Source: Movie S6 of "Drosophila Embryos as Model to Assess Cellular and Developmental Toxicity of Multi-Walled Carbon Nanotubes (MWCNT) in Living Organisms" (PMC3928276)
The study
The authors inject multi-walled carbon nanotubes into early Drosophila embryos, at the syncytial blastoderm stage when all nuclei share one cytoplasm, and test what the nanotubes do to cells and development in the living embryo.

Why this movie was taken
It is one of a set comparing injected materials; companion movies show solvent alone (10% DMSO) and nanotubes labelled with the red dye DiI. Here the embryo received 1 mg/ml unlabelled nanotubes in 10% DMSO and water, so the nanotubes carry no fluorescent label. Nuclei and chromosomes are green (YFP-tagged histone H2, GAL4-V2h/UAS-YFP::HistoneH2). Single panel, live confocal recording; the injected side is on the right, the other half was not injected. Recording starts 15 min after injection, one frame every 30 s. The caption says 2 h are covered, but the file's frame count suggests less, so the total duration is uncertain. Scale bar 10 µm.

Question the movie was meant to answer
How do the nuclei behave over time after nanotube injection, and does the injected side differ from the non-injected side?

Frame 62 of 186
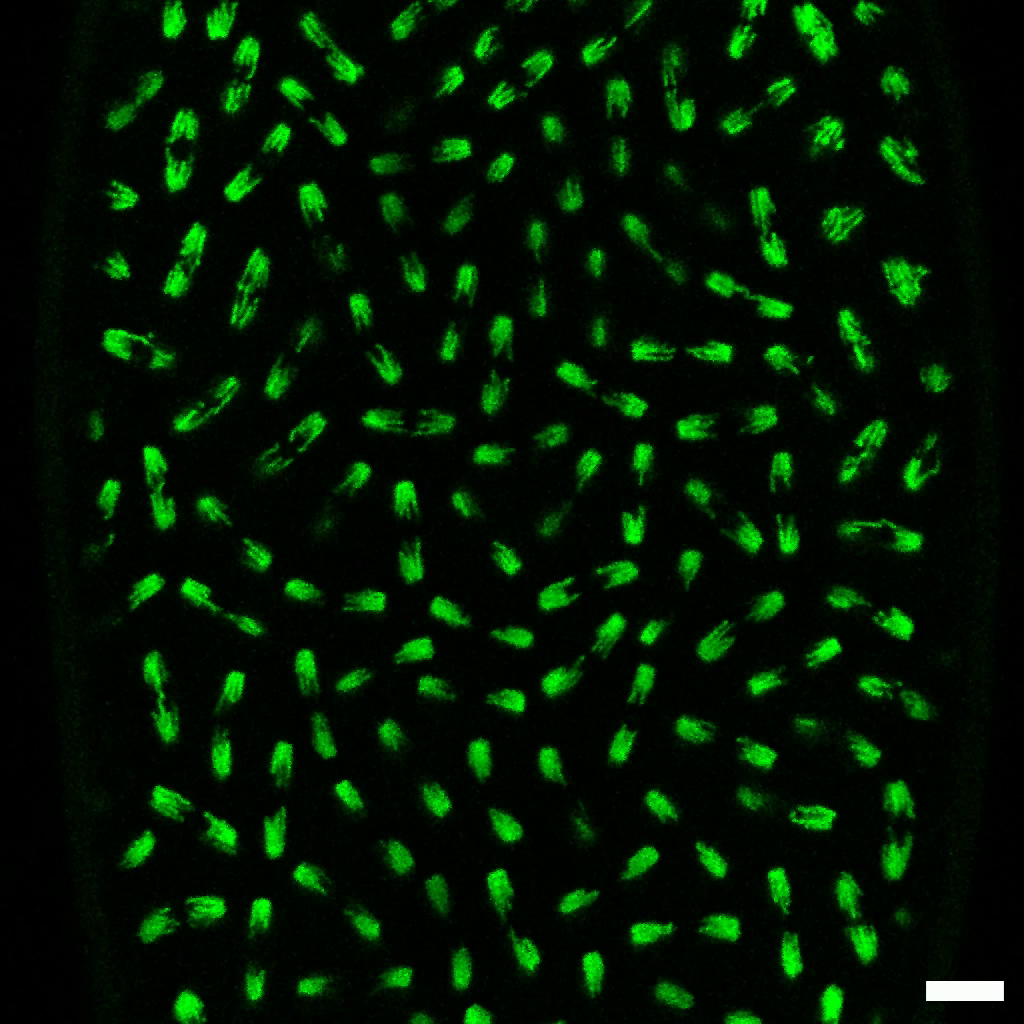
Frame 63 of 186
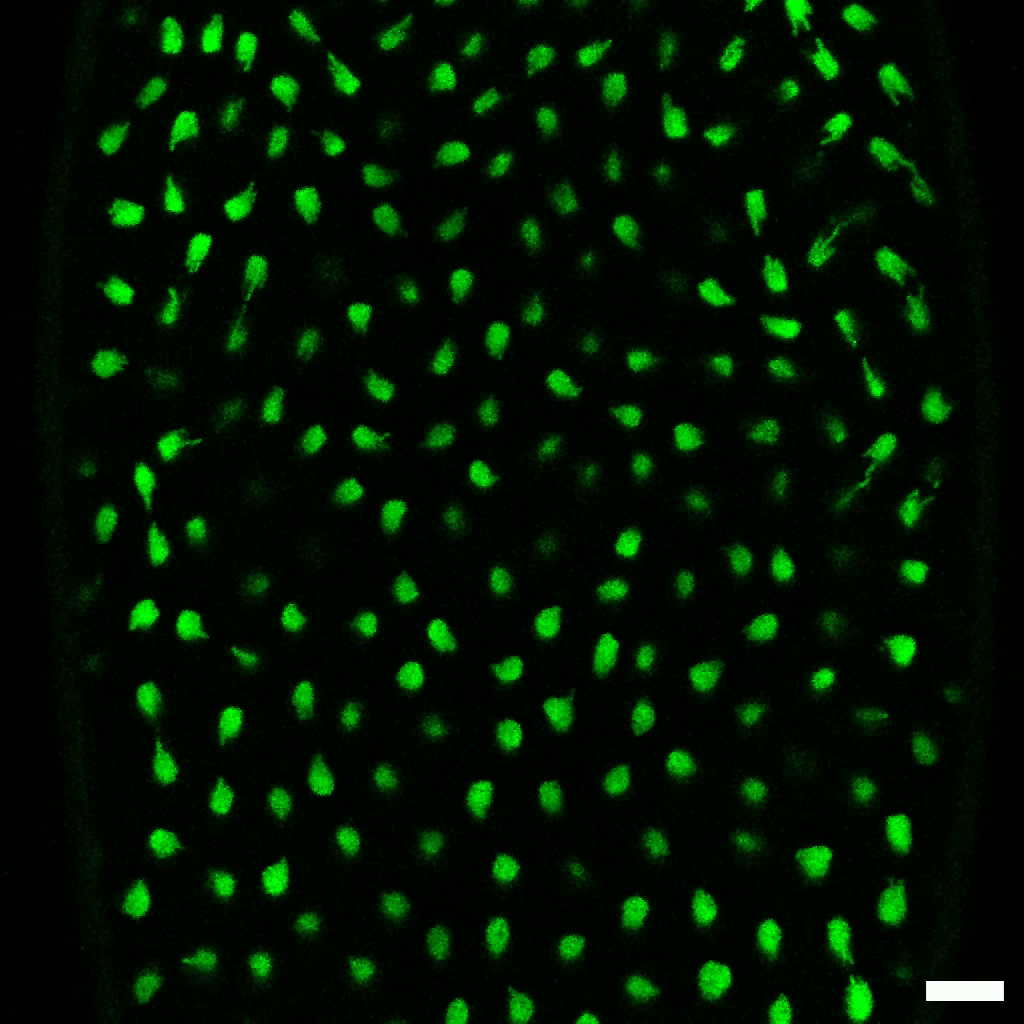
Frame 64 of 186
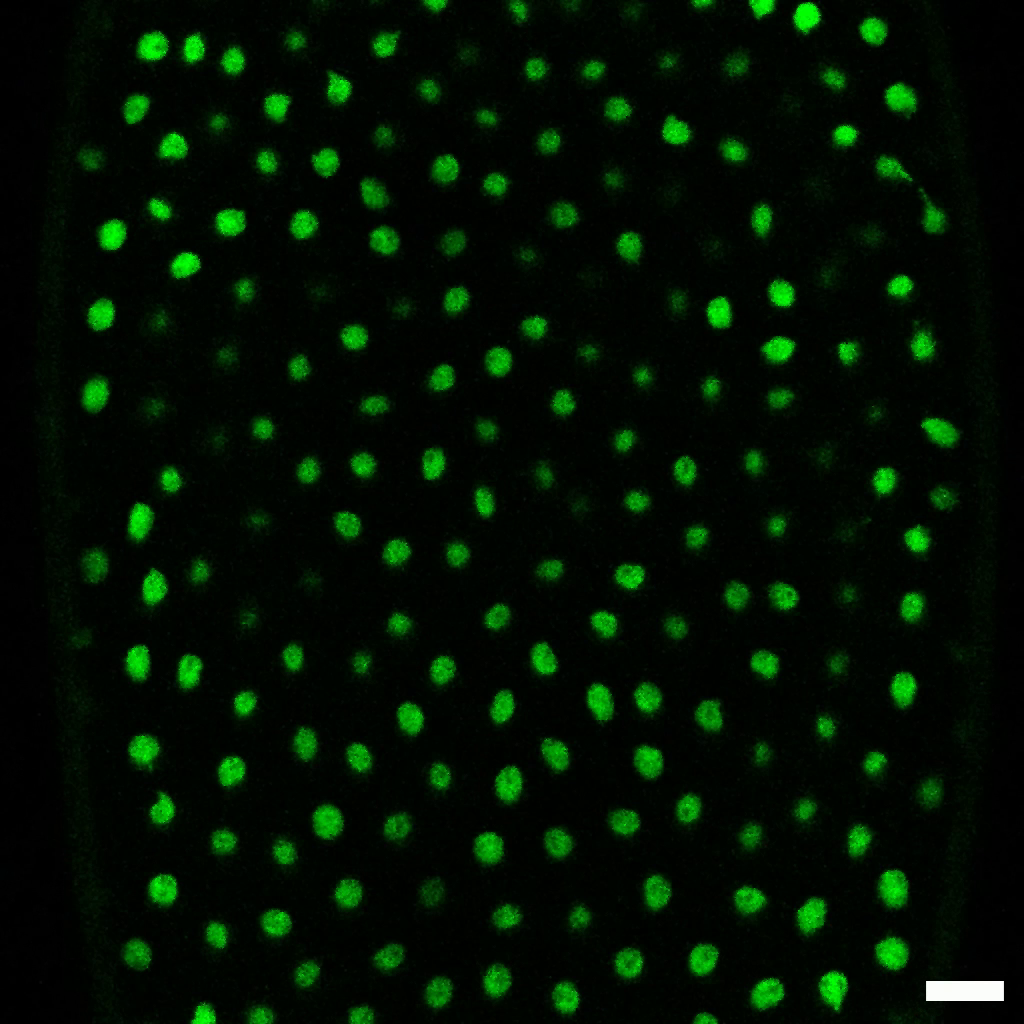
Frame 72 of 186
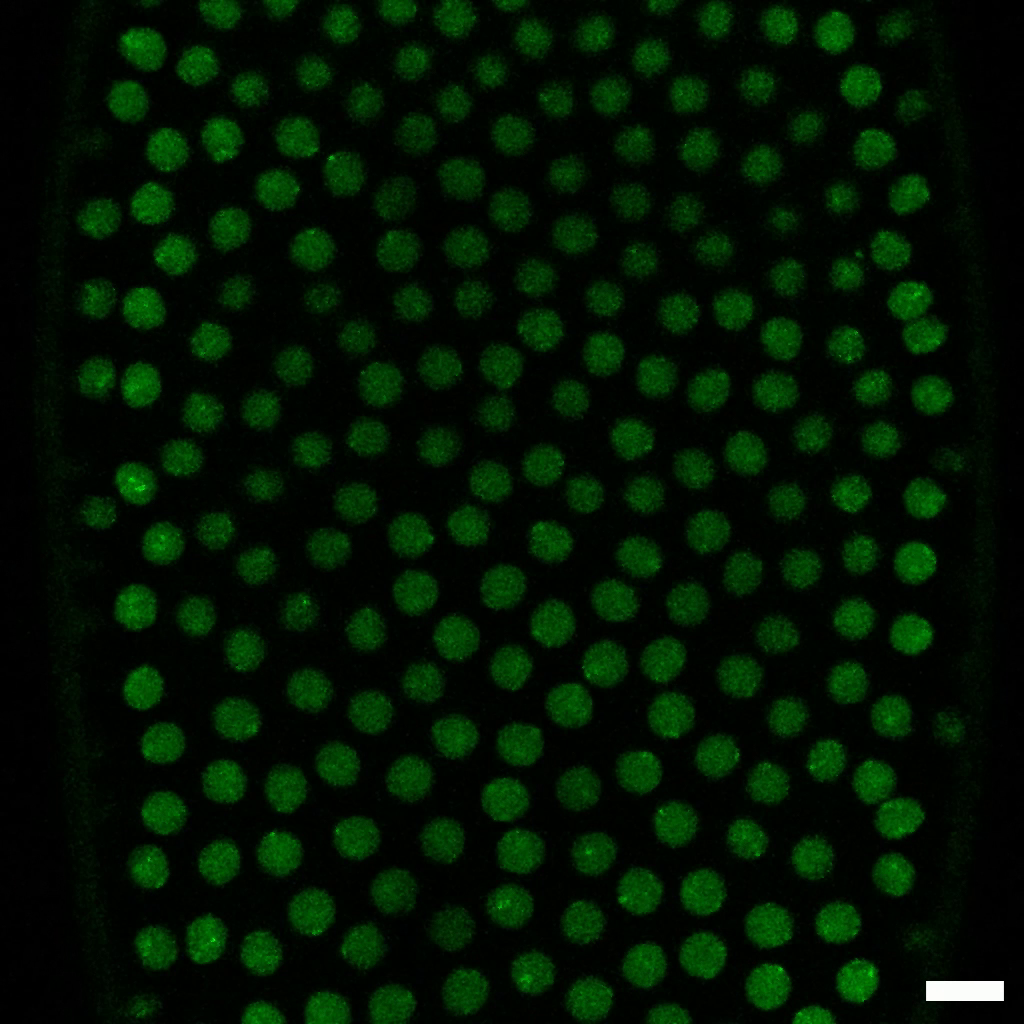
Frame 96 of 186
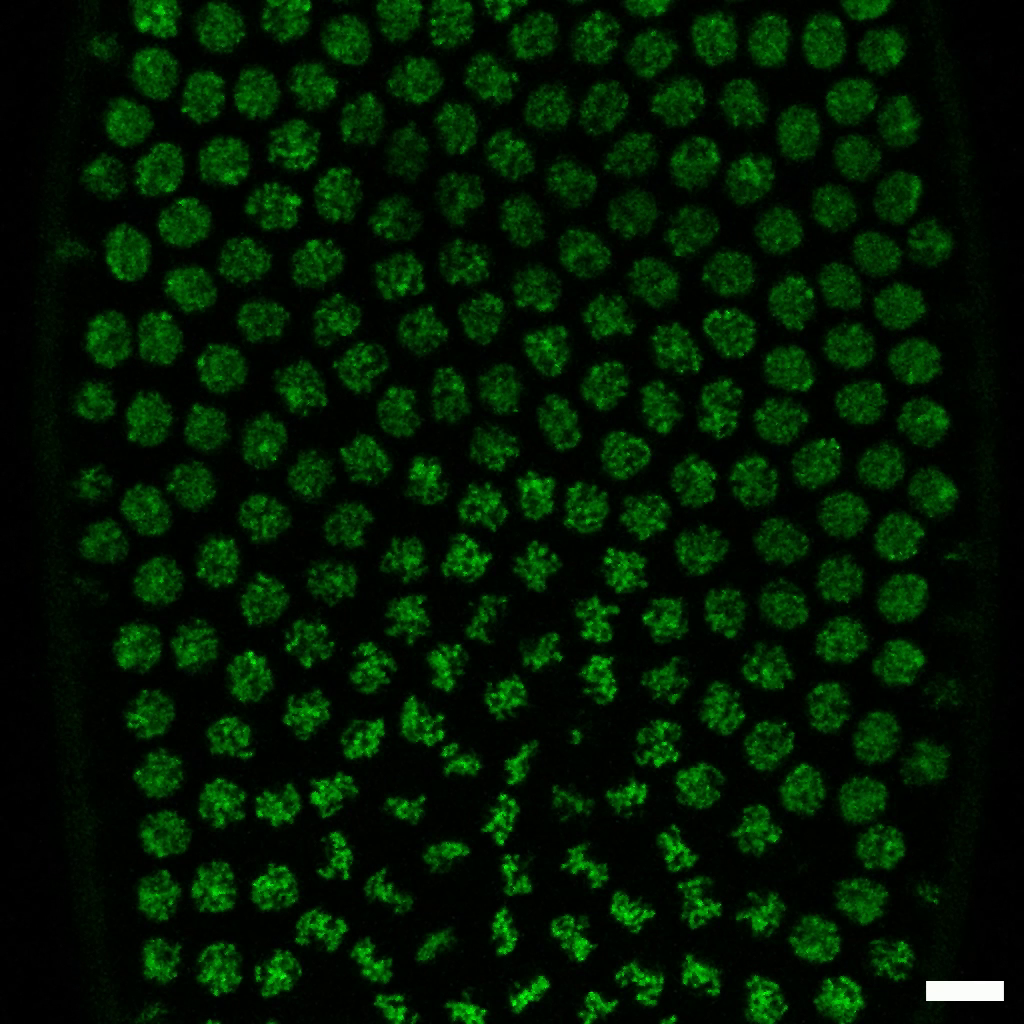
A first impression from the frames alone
A solitary late mitotic figure is followed by mid-interphase loss of both daughters. Seen: in frame 62 one figure is still barely split while its neighbours are well separated. Notes trace the two nuclei lost later to a late figure in this mitosis. Both form rounded interphase nuclei by frame 72, then become small, bright and irregular in frames 79-84, reduce to fragments by 89 and are absent by 94. Established: Chk2-linked nuclear fallout follows damage or faulty division in these embryos. Unusual here are a one-figure delay in a shared cytoplasm, implying local control of anaphase, and a collapse several minutes after apparent recovery rather than directly at telophase. The trigger, perhaps failed replication or retained damage, is inference.

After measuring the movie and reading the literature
Sister nuclei lost together, after an on-time division
One pair of sister nuclei shrinks and drops out of view about six minutes after dividing, as described, but their division was not late for its neighbourhood, and paired nuclear loss is already known in fly embryos.

In the early fly embryo nuclei divide in one shared cytoplasm, and faulty ones are discarded by sinking into the yolk. The first reader saw a single late figure in frame 62 and traced two later-lost nuclei to it. What follows rests on one pair in one embryo, with no marker for damage or centrosomes, so the cause is untested.

The loss is real. Two of about 173 interior nuclei in cycle 13 round up after mitosis 12, look near-normal to about frame 76, then shrink, brighten slightly and disappear by frames 92-94 while close neighbours keep growing. A third automatic hit proved false. Allowing for a duplicate every sixth frame, shrinkage starts about 6.5 min after frame 62 and ends about 12.5 min after it.

They are sisters, but their division was not a solitary laggard. In frame 61 the parental figure is already in anaphase, tilted so that one half is below focus. Among 13 nearby figures, 5 of the other 12 are less elongated. The 'barely split' body of frame 62 is one daughter, 65 px from its faint sister. Of two clearly later neighbours, 3 of 3 trackable daughters survive to frame 97. Against this reading, the in-focus daughter is unusually bright and, in frame 63, large, and a lag shorter than one 30 s frame could hide in the tilt. The inference of local anaphase control is not supported.

Loss after apparent recovery is not unusual either. A neighbouring pair on the non-injected side does the same in cycle 14. In the labelled-nanotube movie one nucleus goes in cycle 13 and a sister pair in cycle 14, after a lagging chromatin piece. In the DMSO control one nucleus, probably the one with a chromatin tail, shrinks likewise, though it is still visible at frame 162. Nanotubes are not required; rates were not compared.

The best explanation is ordinary nuclear fallout after a subtle chromosome fault. The fault is inferred from looped trailing arms and a large, unrounded telophase daughter; no bridge is seen. Sinking is inferred too, since at most 2 µm of depth was imaged.

The source paper names fallout as the fate of failed nuclei and states, without data, that nanotubes do not increase it; its Fig 2 plots division times only. A 2026 study found that paired losses are always sister losses after defective division, at variable delay. The event is a known kind; the one unusual claim came from a tilted spindle.

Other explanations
1. Solitary anaphase delay under local control (about 5%). For: frame-62 shape; bright large daughter. Against: 5 of 12 neighbouring figures are less elongated in frame 61; intensity is not doubled; 3 of 3 trackable daughters of two later figures survive. A lag below 30 s is not excluded.
2. Spindle tilt or poor anchoring alone, no chromosome fault (about 12%). For: one half is out of focus. Against: both sisters are lost, and both were back in focus and round by frames 64-66.
3. Focus or drift artefact (below 3%). Against: adjacent nuclei stay in focus and grow while these shrink in place.
4. Nanotube toxicity: not testable on one pair. Similar shrinkage occurs in the DMSO control and on the non-injected side, so nanotubes are not required; a raised rate is not excluded.

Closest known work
Nearest: PMC13197460 (Nat Commun 2026; opened). Live histone imaging; every pairwise loss was a loss of sister nuclei, traced to a division with segregation defects and telophase delay, at all temperatures; expulsion in the next interphase or later, without a fixed time course; its Fig 4E example spans interphases 12-13. Same: paired sister loss in interphase 13 after mitosis 12, some minutes later. Differs: no injection, explicit lagging chromosomes, many embryos. Left as new: nothing established. 
PMC3566930 (opened): fixed mof-mutant embryos with asynchrony, bridges, Chk2-dependent fallout and centrosome inactivation. 
PMC3928276 (source; opened): names fallout as the fate of failed nuclei. 
Recalled only, not found in searches: 1993 work by Sullivan and colleagues on anaphase delays in individual syncytial nuclei; a lead, not evidence.

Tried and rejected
Undivided-figure test for frame 62 (intensity, area, neighbour accounting): rejected. Local lateness ranking of 13 figures in frame 61: the figure is eighth longest, not an outlier. Third cycle-13 hit: false positive. Loss screen in cycles 12-14 of three movies: many hits are prophase, focus or cycle-14 shrinkage; S5 cycle-13 hit near (785,567) showed no loss, the other was not checked; counts are not compared between conditions. Automatic linking across the frame 63-64 drift was incomplete, so no embryo-wide survival fraction is given. The first reader's full test, blind tracking of every late figure through all mitoses, was not done.

